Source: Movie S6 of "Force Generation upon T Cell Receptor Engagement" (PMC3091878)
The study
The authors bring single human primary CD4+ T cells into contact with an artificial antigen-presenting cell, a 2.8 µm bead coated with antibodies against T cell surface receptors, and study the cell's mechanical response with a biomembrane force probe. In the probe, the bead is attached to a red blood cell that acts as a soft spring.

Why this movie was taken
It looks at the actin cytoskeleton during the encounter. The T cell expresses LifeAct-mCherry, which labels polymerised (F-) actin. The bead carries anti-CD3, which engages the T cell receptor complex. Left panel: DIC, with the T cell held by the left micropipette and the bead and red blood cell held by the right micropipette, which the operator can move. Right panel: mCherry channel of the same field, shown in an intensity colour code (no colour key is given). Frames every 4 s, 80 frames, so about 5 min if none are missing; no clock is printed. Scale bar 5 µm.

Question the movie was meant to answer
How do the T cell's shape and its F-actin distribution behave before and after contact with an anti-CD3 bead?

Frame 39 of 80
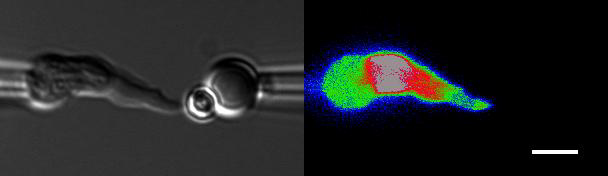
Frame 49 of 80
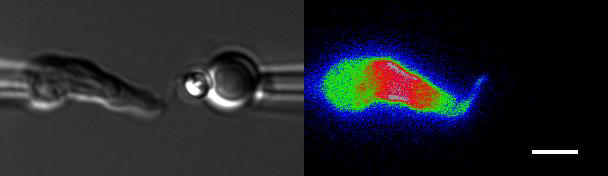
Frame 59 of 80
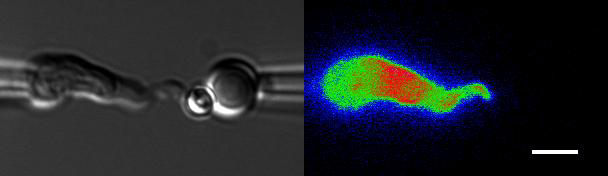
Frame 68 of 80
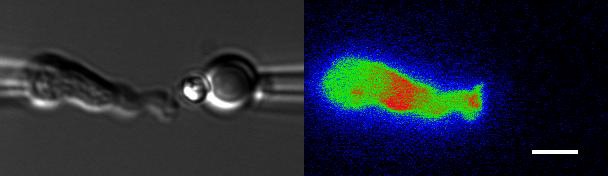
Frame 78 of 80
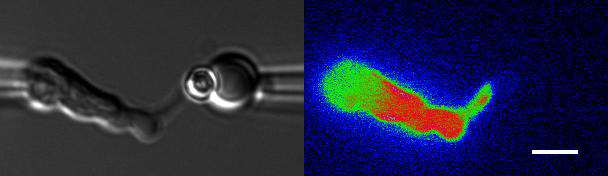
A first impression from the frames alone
The protrusion moves the bead sideways and through focus, motions that the probe's axial force reading would largely miss. Seen: with the pipette almost fixed, the bead swings off axis and back by about 1-2 µm in the intervals around frames 34-41, 43-52, 55-61 and 61-68. At frames 73-75 it moves back over the red cell and out of focus, then returns by frame 77. The red cell tilts without clear stretch. Established: the probe reads force along the red cell-pipette axis. Inference: curved, stiff growth pushes obliquely and each excursion ends when the process yields or reorients. Rolling of the bead, bending torque at the bead-red cell bond and active sideways pulling remain possible.

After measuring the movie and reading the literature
Growing T-cell arm tips the force-sensor bead off axis
As an activated human T cell extends an arm onto an antibody-coated bead, the bead is swung sideways and out of focus around the soft red blood cell that holds it; the swings are real in this one cell, but the paper already reports this bending and says it stopped the authors measuring the pushing force.

What could not be tested comes first. There is no lateral calibration, depth calibration or movie of a cell without actin, so force and cause stay inferred. The one test of cause that could be run went against the claim: F-actin near the bead does not predict the swings.

The bead does swing, in this one cell. The probe pipette stops near frame 30 and then moves by no more than about 0.25 µm. From frame 43 to 67 the bead makes three sideways legs, up, down and up, of 1.35, 1.7 and 1.4 µm; a second method gives 1.6-1.9 µm. Before contact the same free probe moves 0.09 µm over four frames. At about 70-75 the bead goes back over the red cell and out of focus, returning by 77; its exact path along the axis depends on the tracking method.

The motion is three-dimensional: as the bead appears closer to the red cell's centre its image darkens (Spearman 0.86). The red cell follows sideways by up to 0.96 µm but axially by only about 0.05 µm, so it tilts rather than stretches. True stretch is obvious in Movie S5 and Fig 3A.

One part fails. Between frames 38 and 39 both pipettes change focus in a single frame. The first listed excursion spans this refocus, and the bead's new look there is not motion.

Swings are large in 3 of 3 other anti-CD3-only movies opened, two of them measured (S1 3.6 µm, S2 2.9 µm) and S5 by eye. They are smaller in 2 of 2 anti-CD18-containing movies (0.70 and 1.14 µm), as Fig 4 would lead one to expect. The count is one cell per movie.

The best explanation is oblique pushing on a support that is soft in bending. Frames suggest it: the bead returns as the tip thins to a tether, and goes down as a loop lies on it. Sideways pulling and rolling are not excluded, and that each swing ends by yielding is untested.

It is not new in kind. The nearest paper is the source itself. It says that pushing buckles the probe off axis, proposes oblique pushing and instability, states that this prevented force measurement, and built the moving-probe protocol to avoid it. Movie S2 and Fig 2A show it; calibration and residual force are axial only. What remains is a measured track and the late recurrence in Movie S6: a footnote from one cell.

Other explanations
(1) Active sideways pulling in some legs (43-50, 75-77), when a tether joins tip and bead. For: tether visible. Against: no visible red-cell stretch; but sideways pulling need not stretch it, so this is not excluded. About 20% as main cause. (2) Bead rolling or slipping on the red cell. For: the move over the red cell in about 70-75 with little red-cell shift. Against as sole cause: red-cell y follows bead y (Spearman 0.89). Likely contributes. (3) Operator, stage, drift or refocus: excluded for 39-80; explains the change of look at 38/39. (4) Passive wobble of a free probe: about 2%; free probe ranges 0.09 µm in 4 pre-contact frames, though 16 s is short.

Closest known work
Nearest: PMC3091878 (opened; the source): same effect, same proposed cause, same consequence for the force reading. Left as new: only a measured off-axis track, and that swings recur late in Movie S6, in one cell. PMC8964576 (opened at passages; BFP review): gives protrusion length as horizontal displacement of the bead apex; nothing on off-axis loss in the passages found. PMC6946705 (opened at passages; deformable microparticles incl. cytotoxic T cells): normal and shear forces in 3D from particle shape, not a swinging bead. PMC3029235 (not opened, abstract): model of protrusive push by neutrophils on zymosan. Other searches gave nothing closer.

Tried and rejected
Radial-symmetry tracking jumped to the red-cell rim in frames 34-38 and 9-12, and was wrong for 7-11 with a bad seed; reseeded, it works for frames 1-4 and 7-8. Left-arc Hough fit is biased left on defocused beads. Ring-centre check agrees in y, not in x. F-actin area near bead as predictor: no relation beyond the shift null (colour-coded display data). Duplicate frames: none.

